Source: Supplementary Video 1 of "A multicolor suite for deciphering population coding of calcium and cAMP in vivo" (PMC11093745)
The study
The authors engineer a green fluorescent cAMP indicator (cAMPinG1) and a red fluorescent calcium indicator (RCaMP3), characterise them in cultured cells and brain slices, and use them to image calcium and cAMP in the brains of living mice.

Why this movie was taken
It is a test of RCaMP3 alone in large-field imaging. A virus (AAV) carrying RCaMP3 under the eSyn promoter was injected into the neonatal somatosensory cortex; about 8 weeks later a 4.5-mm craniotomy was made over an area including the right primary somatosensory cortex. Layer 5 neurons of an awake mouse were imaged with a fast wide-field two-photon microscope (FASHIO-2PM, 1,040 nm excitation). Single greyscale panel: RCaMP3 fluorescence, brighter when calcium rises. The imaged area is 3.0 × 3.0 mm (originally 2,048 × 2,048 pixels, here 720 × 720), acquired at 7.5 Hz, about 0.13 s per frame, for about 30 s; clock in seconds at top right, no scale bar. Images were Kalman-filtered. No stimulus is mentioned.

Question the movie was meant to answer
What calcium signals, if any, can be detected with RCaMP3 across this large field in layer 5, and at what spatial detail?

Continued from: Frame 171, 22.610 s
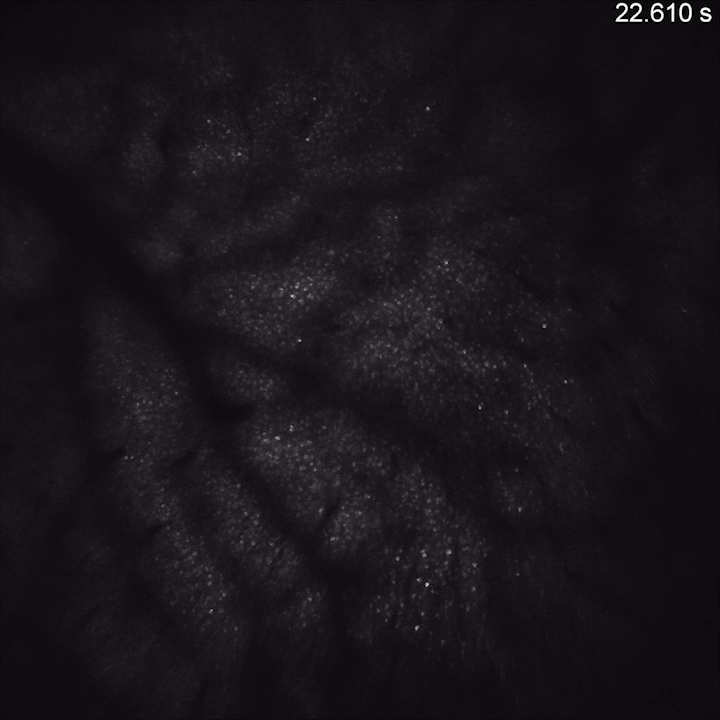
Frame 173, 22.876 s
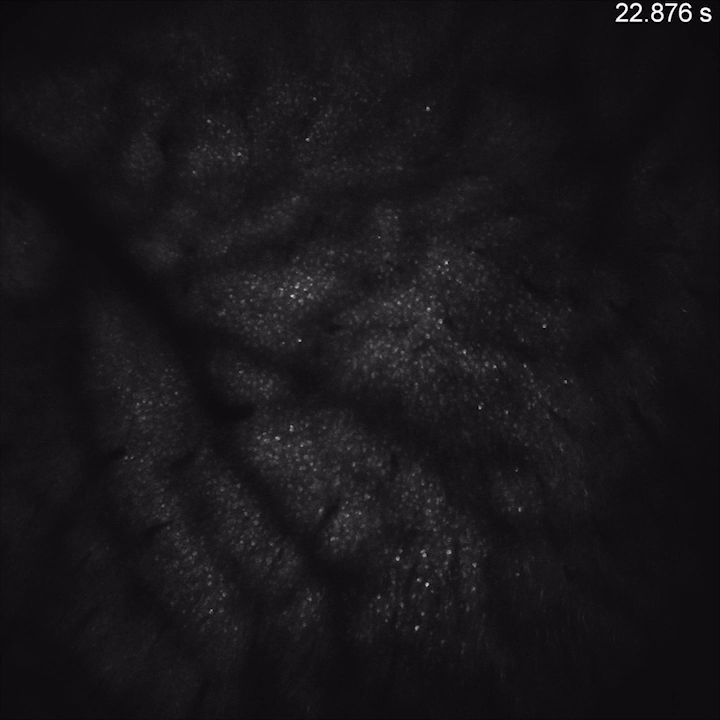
Layer 5 enters a third population event, with neurons all over the near side of the large vessel raising their calcium over about 0.27 s. More than four in ten labelled spots there gain at least 5% in each of the two frames, while almost none fall and cortex across the vessel stays level. The pair on the outer side of the central patch leads visually: the stronger soma is indistinct at 22.61 s and clearly bright by 22.88 s, and its neighbour roughly 70 µm away rises with it. A soma in the lower group and several in the patch beside the central one rise in the same frames. Shared input driving spikes in many cells is the likeliest cause.

This pair also rose at 9.4 and 17.2 s, so the same cells are being recruited by each event. A bright soma about 240 µm away gains little, and one of the strongest lower-group cells holds steady, so participation is broad but not uniform. The tissue slides by a fraction of a micrometre at the same time, which probably sharpens the outer processes and may mean the animal moved, but it cannot easily brighten one side of the vessel alone.

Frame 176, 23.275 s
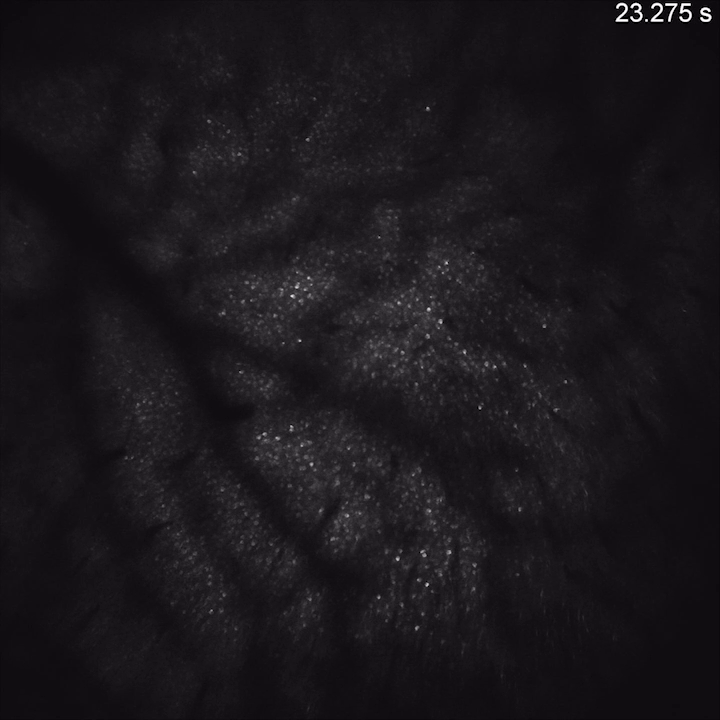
Layer 5's third population event keeps building over this 0.4 s. The average gain on the near side of the large vessel climbs from about 15% to 25% above rest. The pair on the outer side of the central patch keeps rising and a third soma nearby joins it, two somata in the patch above the lower group gain more than half their brightness, and cells in its extension, the lower group and the outer strip strengthen as well. Spiking spread through many neurons by shared input explains a rise this broad; the staggered gains suggest that cells are still being recruited. In other work, large cortical populations co-activate with spontaneous movement and arousal [PMC11136495], which is a plausible trigger here but is not shown.

Some tissue movement does accompany the rise, about half a micrometre sideways, and may sharpen the thin processes and fine vessel shadows and account for a fade of about 2% across the vessel. It would not readily give a 10% gain in most cells on one side with almost none falling. The weaker gains still include haze from neurites and out-of-focus cells, so they are less certain cell by cell than as a population.

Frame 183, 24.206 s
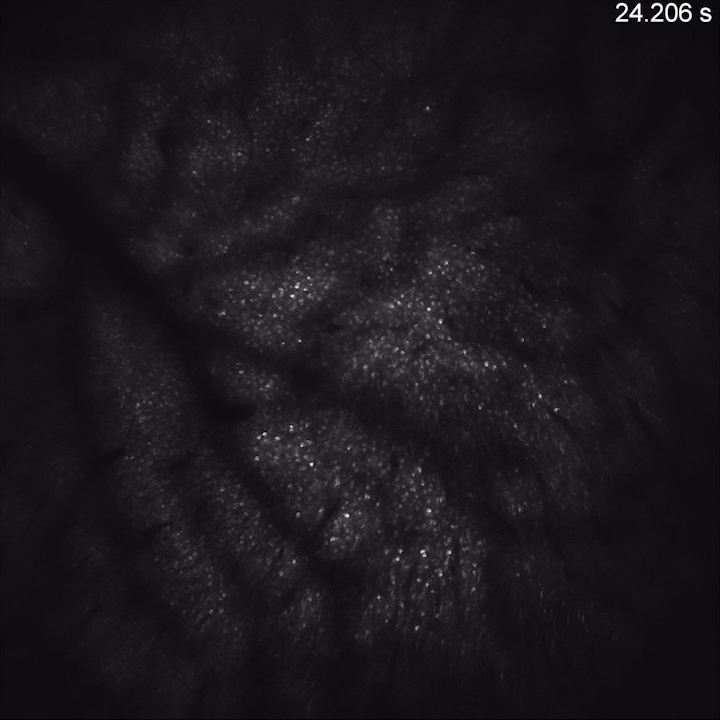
Layer 5's third population event continues to grow rather than breaking up, with the average gain rising from about 25% to 37% above rest. Unlike the two earlier events, which peaked within about 0.6 s, this one is still recruiting after more than a second, so the shared drive is probably lasting longer and keeping many cells firing. Recruitment is staggered: in the patch above the lower group, two somata roughly 260 µm apart strengthen strongly by about 23.7 s and stay bright at 24.2 s, a soma in the outer strip nearly doubles, and in the central patch a cell that had been dim comes on only after about 23.8 s. The first-recruited pair on that patch's outer side is meanwhile still close to its maximum.

One strong lower-group soma moves the opposite way, losing about a fifth of its signal while its neighbours brighten, as it did during the event at 9 to 10 s. Reduced firing during the population events would explain this, although two cases are too few to be sure.

The far side of the large vessel stays near its resting level, so the event remains one-sided.

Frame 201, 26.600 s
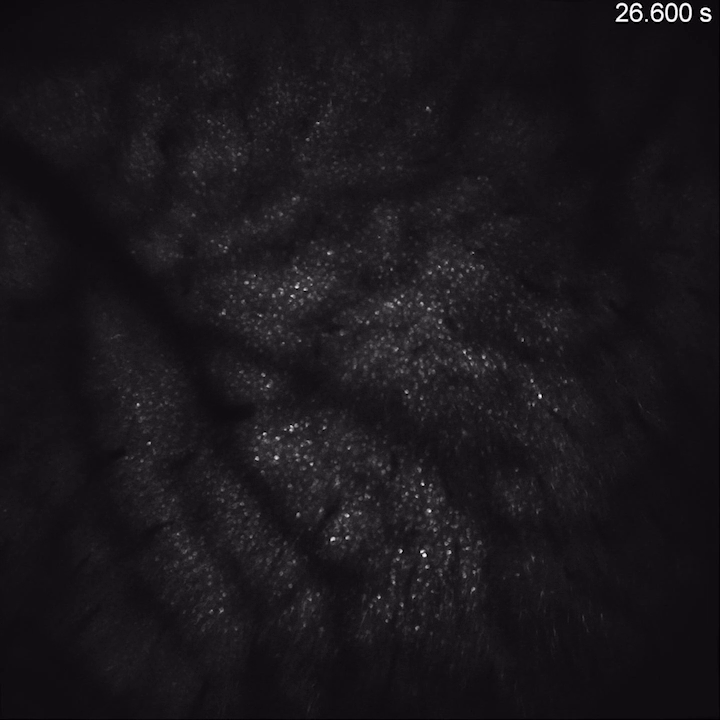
Layer 5 reaches its strongest shared activity at about 25.0 to 25.5 s and then begins to clear its calcium. At the peak about 94% of labelled neurons on the near side of the large vessel are more than 10% above their earlier level and three-quarters more than 25%, against about a quarter above 10% across it. The lower group crests slightly after the central patch. Sustained shared input is the best explanation for a climb lasting over two seconds.

Within the event, cells hand over to one another. In the central patch one early soma declines steadily from about 24.2 s while another, dim until 23.8 s, climbs to its maximum near 25.9 s. In the patch above the lower group, one of the two somata that strengthened around 23.7 s stays near its peak to about 25.5 s before weakening and the other falls slowly throughout; two more come on late, at about 25.5 and 25.8 s. Separate firing histories inside a common episode explain this.

An outer-strip soma strengthens to 26.6 s as a neighbour about 90 µm away dims, and two somata across the large vessel emerge. By 26.6 s the average gain has fallen by more than a third, so clearance now exceeds entry in most cells.

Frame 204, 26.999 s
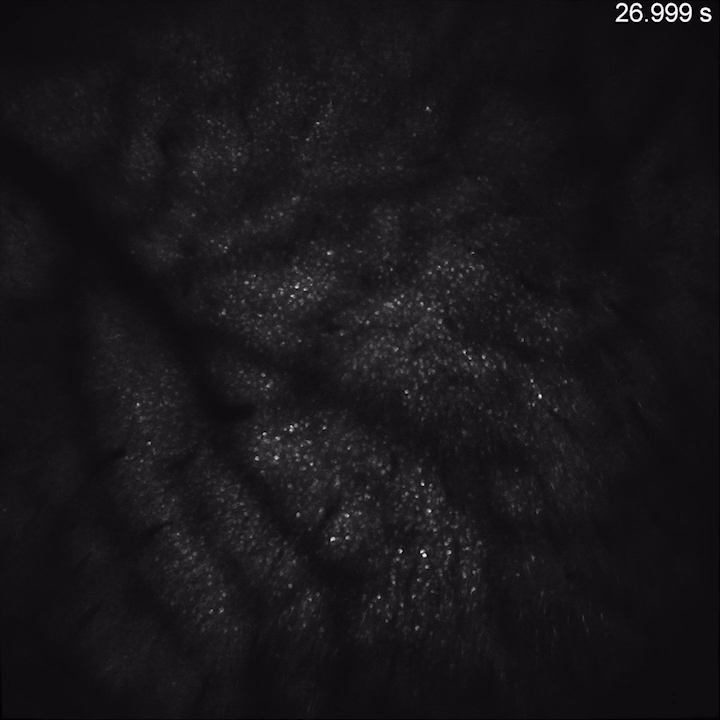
Layer 5 is clearing calcium across the whole recruited population: the average gain drops by about a third in this 0.4 s, from 28% to 19% above rest. About a quarter to a third of labelled neurons on the near side of the large vessel lose 5% or more in each frame while hardly any gain. The shared drive has probably ended, so pumps and exchangers now dominate in cells that fired together. Each cell's fade is modest by eye because a fraction of a second is too short for RCaMP3 to return to baseline.

The fall is not a loss of focus or illumination, because cortex across the large vessel, which had not joined the rise, holds level or gains slightly. The central patch, its neighbour and the patch above the lower group all soften together as their cells and the haze between them dim.

The strongest lower-group somata and the outer-strip soma that had strengthened by 26.6 s lose only a little and remain bright. Continued spiking would keep them up, though so would a slow decay from a high level.

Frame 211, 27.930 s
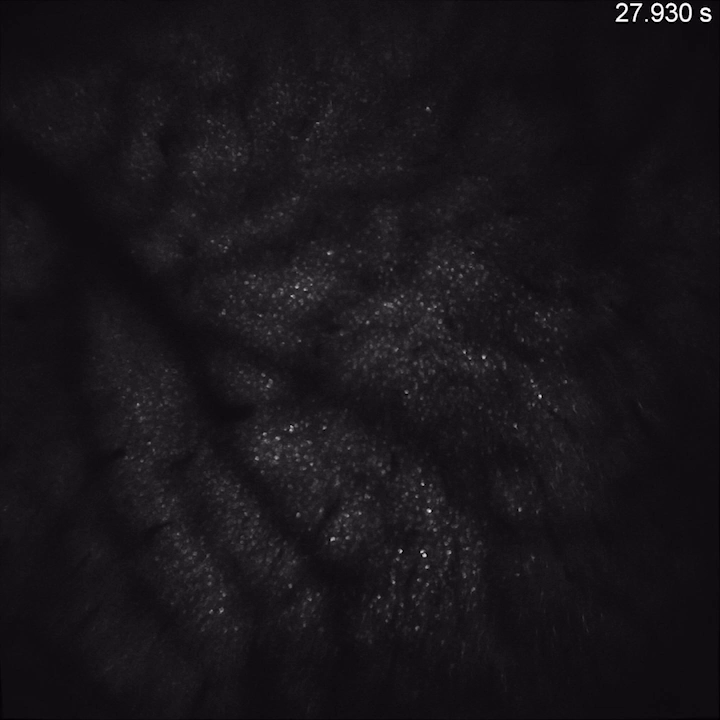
Layer 5's third population event is nearly over, with the average gain on the near side of the large vessel falling from about 19% to 7% above rest in 0.9 s. In the patch above the lower group, several strong somata fade toward their neighbours, and the outer-strip soma that had strengthened by 26.6 s weakens. Less spiking lets pumps and exchangers outpace calcium entry, and the slow tail follows a rise that took over two seconds to build.

As the shared signal drains away, separate firing shows through again. Between that patch and the lower group, one soma strengthens from about 27.4 s and is among the brightest there by 27.9 s, while a bright neighbour roughly 120 µm away changes little; a soma in the outer strip also begins to rise. New spikes are the likeliest cause. The strongest lower-group somata keep much of their signal.

A few thin processes toward the outer cortex become clearer. A slight focal shift could do this and add to the dimming of faint cells, but the main decline continues the one already under way and needs no shift to explain it.

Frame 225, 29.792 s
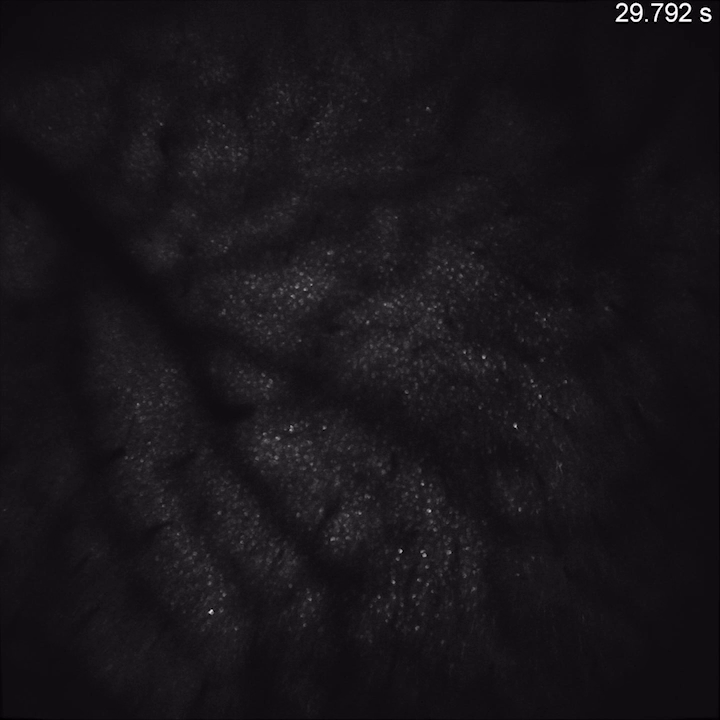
Layer 5 returns to its resting level as a population, while a few separate neurons still raise their calcium. Across the large vessel shadow, a soma that was only modest at 27.9 s stands out by about 28.5 s and is brighter still at 29.8 s, while a neighbour roughly 40 µm away fades. In the outer strip, a soma that had begun to rise stands out by about 28.9 s and persists as a bright soma about 160 µm away dims. New spike bursts are the likeliest cause, and the opposite changes in neighbours argue against focus alone.

The soma that strengthened from 27.4 s declines gradually, as do several cells in the patch above the lower group, consistent with calcium clearance. For about a second around 28.9 s the cortex across the vessel dims by about a tenth and then recovers, and thin processes shift in clarity; this quick, shared dip is more like slight tissue movement than a change in firing.

Within this 30 s, RCaMP3 therefore reports two kinds of activity: sparse, separately timed transients in single cells, and three episodes in which most labelled neurons on one side of the large vessel brighten together.

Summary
Layer 5 neurons convert spikes into RCaMP3 signal. Spikes open voltage-gated calcium channels, calcium brightens the sensor, and pumps and exchangers then clear the ion, with sensor unbinding and filtering stretching the decay. Over 30 s in this awake mouse the neurons worked in two modes. In quiet stretches, scattered somata rose and faded separately: one in the patch above the lower group rose at about 1.9 s and was near its neighbours' level by about 5.6 s. Against this, three population events swept up most labelled neurons between the large vessel shadow and the outer cortex. The first began at about 9.2 s, peaked at 9.8 s and had a small second pulse at 12 s; the second began at 17.0 s and peaked by 17.8 s; the third began at 22.7 s, built for over two seconds to a peak at 25.0 to 25.5 s and was nearly cleared by 28 s. About 87%, 68% and 94% of cells there rose by more than 10%, starting within a few frames of one another with no resolvable travelling front. Cortex across the large vessel largely stayed out. Spiking is inferred, not measured.

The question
Yes: RCaMP3 detects calcium signals in layer 5 across much of the 3 mm field, both single-soma transients and synchronous events. The best single-cell evidence is rises beside steady or fading neighbours at 1.9, 16.1 to 16.8 and 28.5 to 29.8 s. The population events are unlikely to be focus or lighting: they rise within frames and fall slowly (the third builds longer), almost no cell falls as others rise, and cortex across the vessel stays near level. Detail reaches single somata; thin processes are visible, but no dendritic or axonal event is convincing. Haze between somata rises too and inflates each cell's signal. Single spikes, sensitivity and true cell counts cannot be judged, and margins and vessel shadows are poorly sampled.

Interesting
First, what drives the three events? Common input linked to spontaneous movement or arousal is likely, since such co-activation is known in other awake mice [PMC11136495], and the tissue slides by up to about a micrometre at the second and third onsets. Confidence in the events is high, in the trigger low. Video of whiskers, body and pupil, with a calcium-insensitive reference fluorophore, would test it.

Second, at least one strong lower-group soma dims during the first and third events while most cells brighten, and ends the movie at about half its starting level. That argues against calcium overload or sensor content alone and suggests suppression. In motor cortex, layer 5B output neurons can be enhanced or suppressed during movement [PMC4451462]. Two occasions are too few; longer recordings with projection labelling would show whether it is a cell class.

Third, the same neighbouring pair in the central patch joins all three events, and about half of the strongest responders in the first are again strongest in the second. A partly fixed set of cells may receive the drive. Why cortex across the vessel stays out is open: another area, weaker expression, or a different depth in curved cortex. Area mapping and imaging at several depths would separate these.

